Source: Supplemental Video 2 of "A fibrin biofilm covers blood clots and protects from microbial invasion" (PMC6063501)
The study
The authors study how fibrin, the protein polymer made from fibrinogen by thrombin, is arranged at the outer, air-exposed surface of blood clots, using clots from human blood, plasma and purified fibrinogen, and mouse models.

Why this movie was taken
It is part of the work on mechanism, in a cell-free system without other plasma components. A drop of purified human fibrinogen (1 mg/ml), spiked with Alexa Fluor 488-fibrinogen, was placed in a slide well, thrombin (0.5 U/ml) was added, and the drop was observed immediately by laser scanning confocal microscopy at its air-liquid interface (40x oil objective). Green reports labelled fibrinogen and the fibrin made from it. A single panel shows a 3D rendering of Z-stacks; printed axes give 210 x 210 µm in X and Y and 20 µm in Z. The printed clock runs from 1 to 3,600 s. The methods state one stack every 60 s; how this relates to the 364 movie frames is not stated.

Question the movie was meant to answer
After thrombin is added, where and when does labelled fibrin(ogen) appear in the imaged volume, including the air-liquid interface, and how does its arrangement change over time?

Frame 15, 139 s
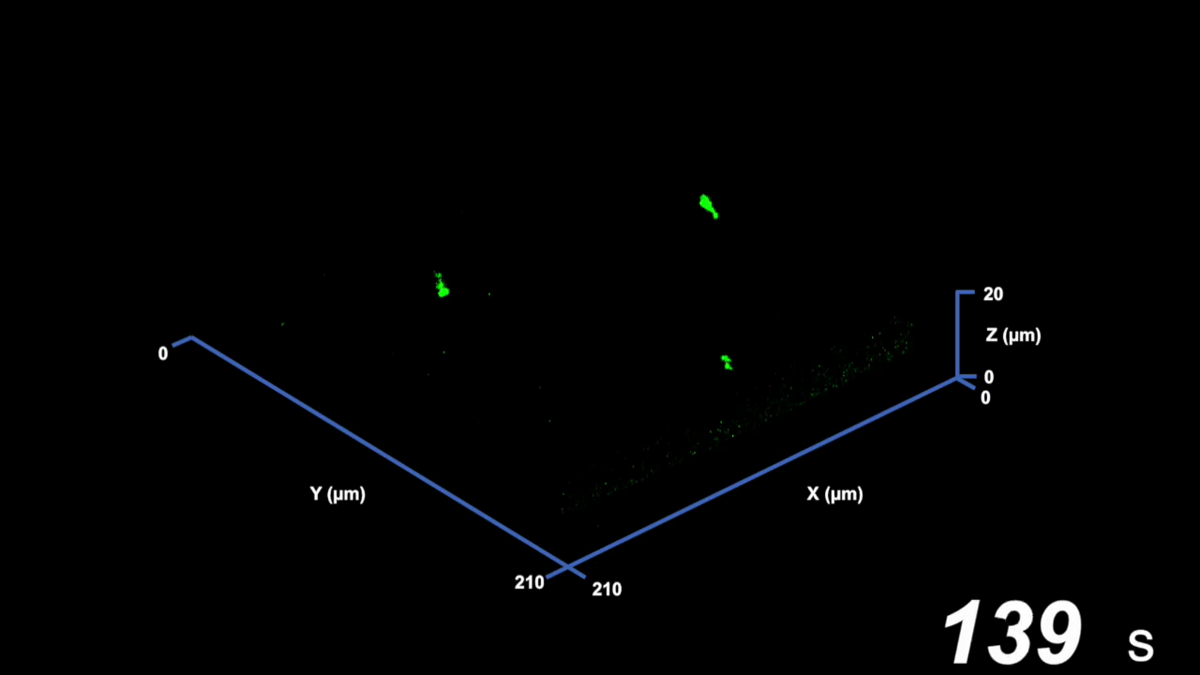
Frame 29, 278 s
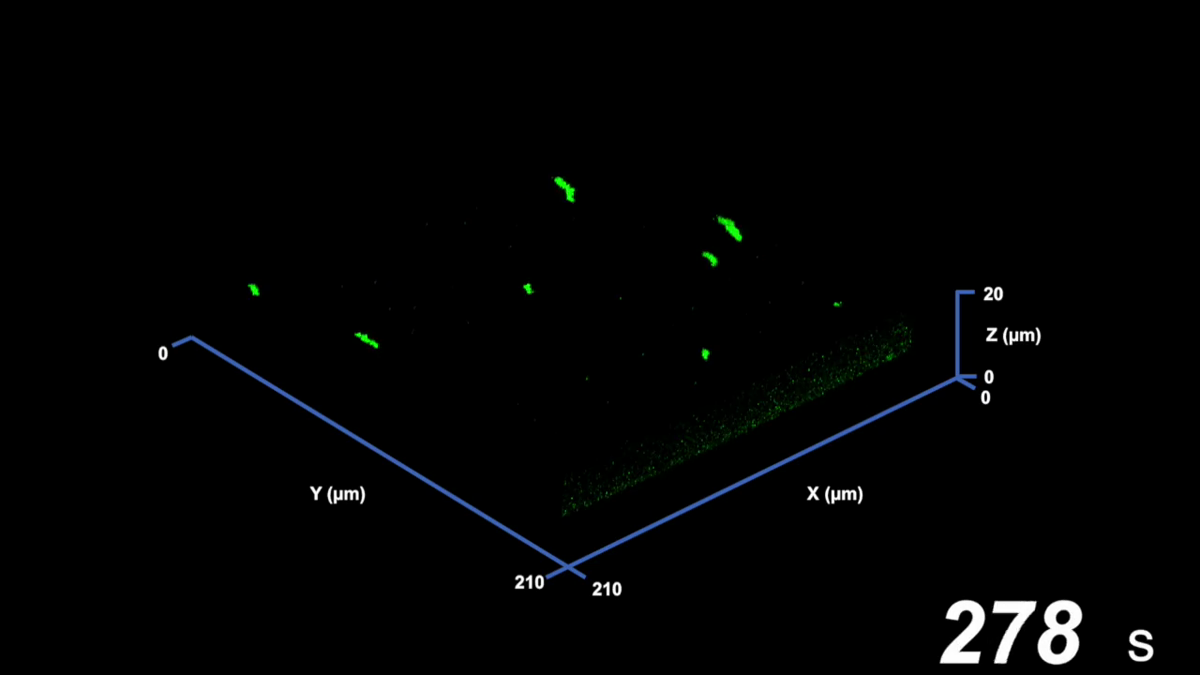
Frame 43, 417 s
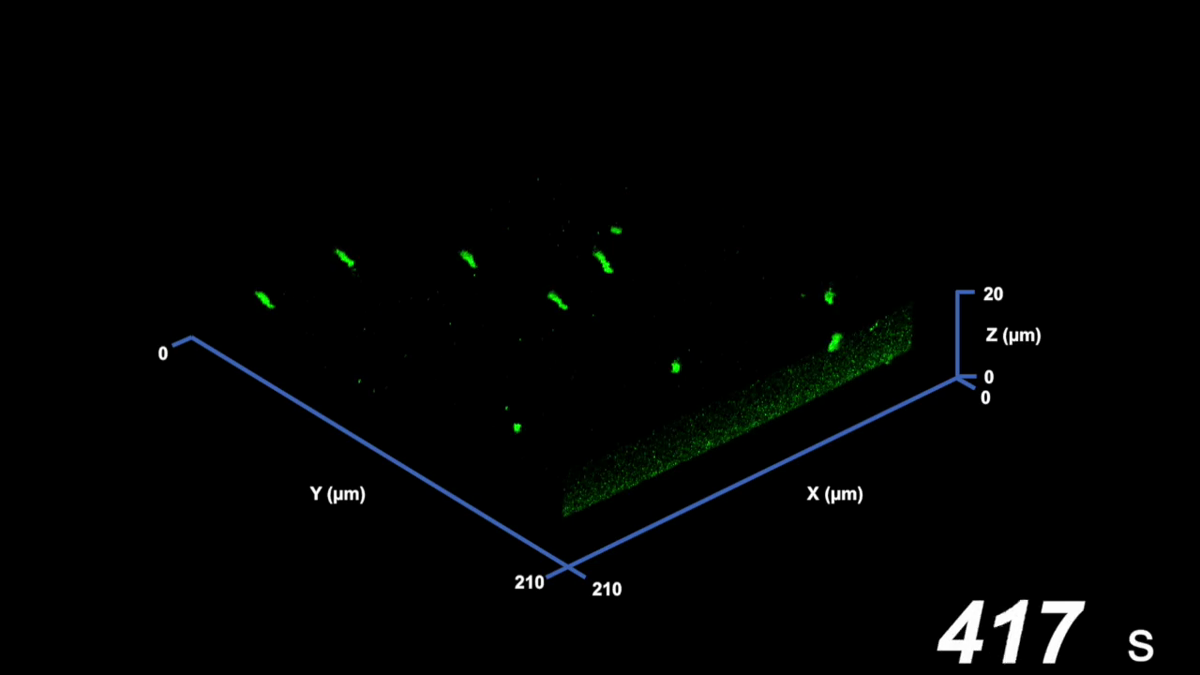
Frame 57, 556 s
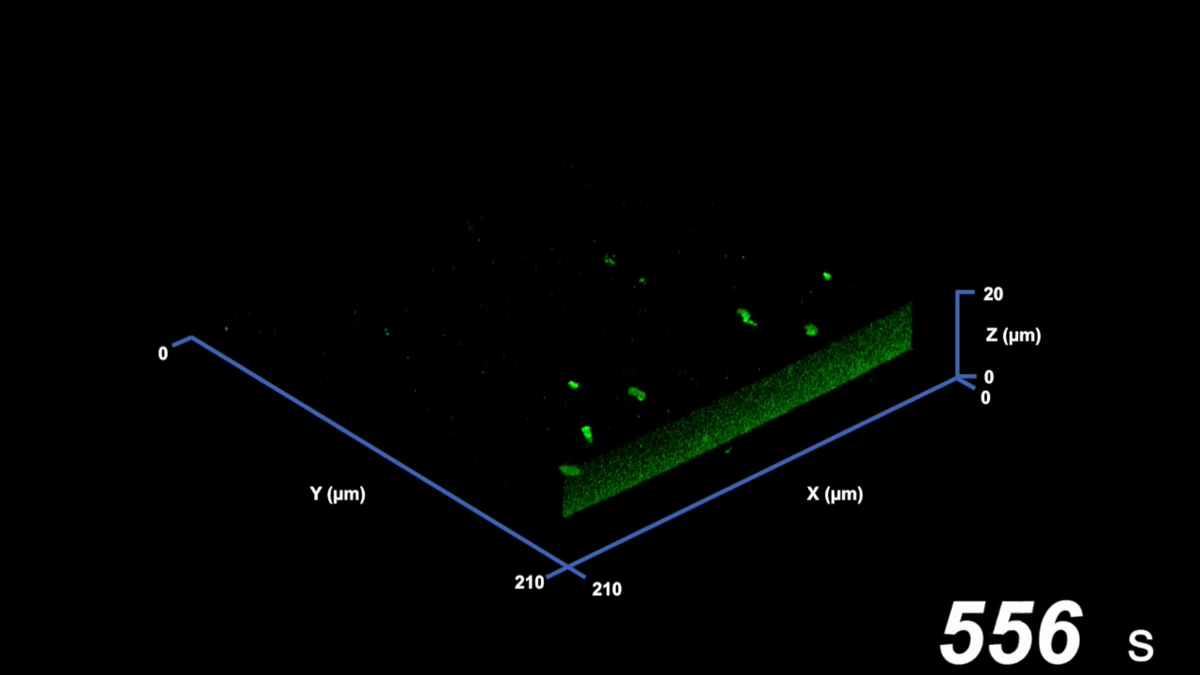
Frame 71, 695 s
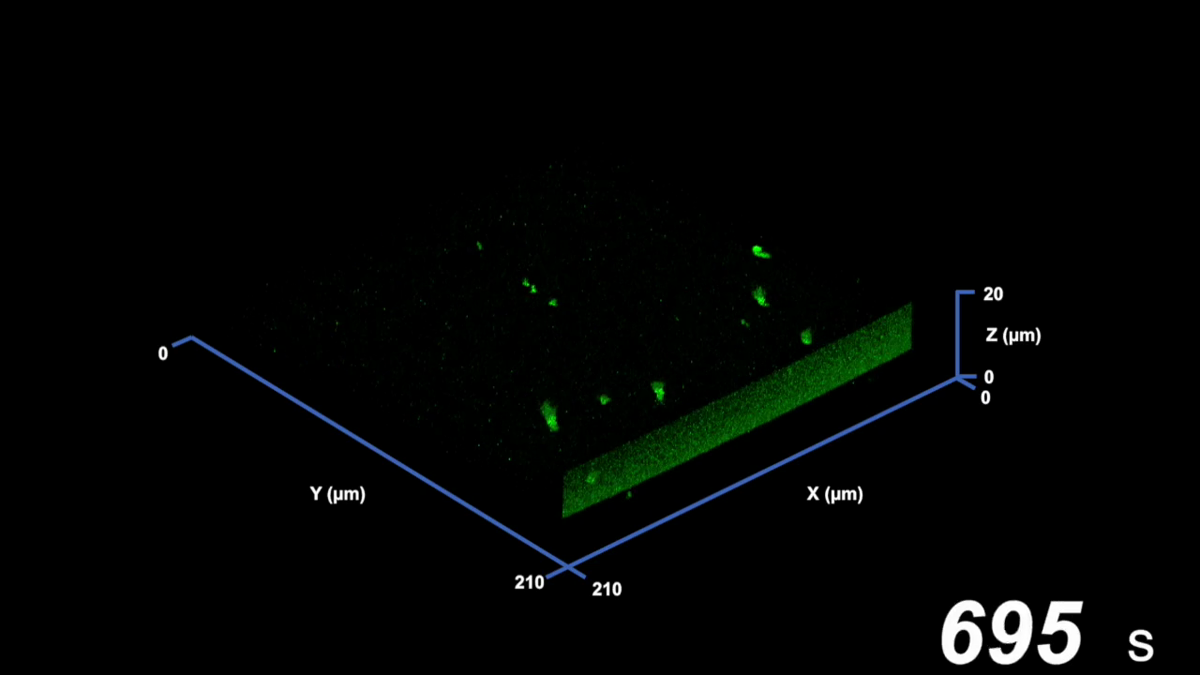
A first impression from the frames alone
A continuous surface-like sheet is visible about 1,000 s before a lasting strand network. Frames show fibrin(ogen) filling a fixed layer from sparse puncta (about 139 s) to a continuous sheet (about 695 s). Aggregates behind it still drift freely, and widespread strands appear only from about 1,740-1,815 s. From established knowledge, fibrinogen adsorbs strongly at air-water boundaries, so the surface may concentrate it and let it assemble first. No cells or other plasma proteins are needed. Whether the early sheet is adsorbed fibrinogen or true fibrin is open, and bulk fibrin too thin to resolve could exist earlier.

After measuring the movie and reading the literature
Clot surface film appears before the inner mesh
In a drop of purified fibrinogen with thrombin, a continuous fluorescent film fills in at the air-facing edge in about 10 minutes, some 17 minutes or more before a lasting strand mesh shows inside the drop, an order that the source paper itself reports.

When thrombin meets fibrinogen in a drop open to air, protein appears first as a film on the drop's edge and only later as a mesh inside it. The order is clear in this one purified thrombin movie, and the authors already report it.

What was not tested comes first. Nothing here tells adsorbed fibrinogen from fibrin in the first 15 minutes, no comparison movie has known matched gain, and oil, petroleum jelly and Tween-20 were used in plasma, not in this purified system.

The sheet is the air-liquid interface. The paper's diagram puts the imaged box at the drop's rim; films fold and tear during lysis, and oil or Tween-20 removes them. It goes from 2% covered at 209 s to 83% at 626 s. Interior strands pass 5% of pixels at 1,805 s. At matched thresholds the sheet always leads, by about 1,040 to 2,290 s depending on the criterion, so the order is firm and the exact delay is not.

The interior is not only dark but still fluid. Before 1,820 s only 3 of 169 bright aggregates hold position to the next stack; after 2,200 s 420 of 450 do. Thin fibrils could exist earlier, but not a network able to hold aggregates.

Several measurements speak against calling the early sheet polymerized fibrin. Its fine texture does not repeat between stacks at 695 s (r 0.11 against a null of 0.07), rising only gradually, though photon noise may cause this. A dim sheet forms without thrombin, and a strong later one with GPRP, which blocks polymerization. Figure 3F shows polymerizing fibrin below the GPRP curve until about 20-25 min, opposite to the order of these two movies. Adsorption first, with fibrin building on it, is the likeliest cause, but is inferred.

The order repeats in 2 of 2 other opened movies that form a network: clearly in plasma with thrombin, and by only one to three stacks with tissue factor. The remaining 3 opened form no strand network and cannot test order. This agrees with the paper's words, film 'before - or at approximately the same rate as' the fibers. Supplemental Figure 4D shows a sheet at 780 s and strands hardly begun at 1,740 s, and Figure 4 draws the same mechanism.

The nearest paper is therefore the source itself (PMC6063501). What remains is a lead range and an interior arrest time from one rendered movie: a refinement, not a new finding.

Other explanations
1. Adsorbed fibrinogen or fibrin monomer is the main component before ~900 s (about 55%; compatible with the surface-first order). For: sheets in movies 6 and 7, Figure 3F early. Against as the whole story: dimmer without thrombin.
2. Bulk fibrin exists early but is too thin or dim to render (about 35% for some protofibrils; about 10% for a network able to hold aggregates). For: thresholded rendering. Against a gel: 3 of 169 early spots hold position against 420 of 450 late.
3. The sheet is a side wall of the rendered volume (under 5%). Against: lysis, oil and Tween results, geometry diagram.
4. Drop spreading, settling or focus change makes the sheet appear (under 10%). The low-to-high fill fits settling or focus drift; but the sheet's outline stays essentially in place and interior aggregates are visible from frame 1.
5. Evaporation at the edge concentrates protein (about 15% contribution). Not tested; it would act without thrombin too.

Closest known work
PMC6063501 (opened, source paper) is the nearest: same movie, finding and mechanism, with no-thrombin, GPRP, reptilase and oil comparisons; left as new are only a threshold-dependent lead time, the interior arrest time and the gradual gain of sheet texture in one movie. PMC10503960 (passages opened): clot-surface fibrin films altered by hydroxyapatite particles, attributed in its abstract to clotting shrinkage; no formation time course in the passages read. PMC6063499 (commentary): tried, not available, not read.

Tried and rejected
First sheet polygon missed the sheet; replaced after locating edges. Raw sheet correlation rejected: gradient and polygon edges inflate it; high-pass correlation with mirrored null used instead. Its value for movies 1 and 3 was not relied on. My earlier single lead of ~1,200 s mixed two criteria; matched thresholds give a range. My earlier '4 of 5 repeat' counted a movie with no network; corrected to 2 of 2. My earlier statement that sheet and strands cross together with tissue factor also mixed criteria; matched ones give 1-3 stacks. A thrombin effect size from movie brightness was rejected: gain unknown and Figure 3F disagrees early. Interior correlation spikes near 2,480 s in several movies look like a repeated stack. The sheet as a cut face of the volume was rejected.

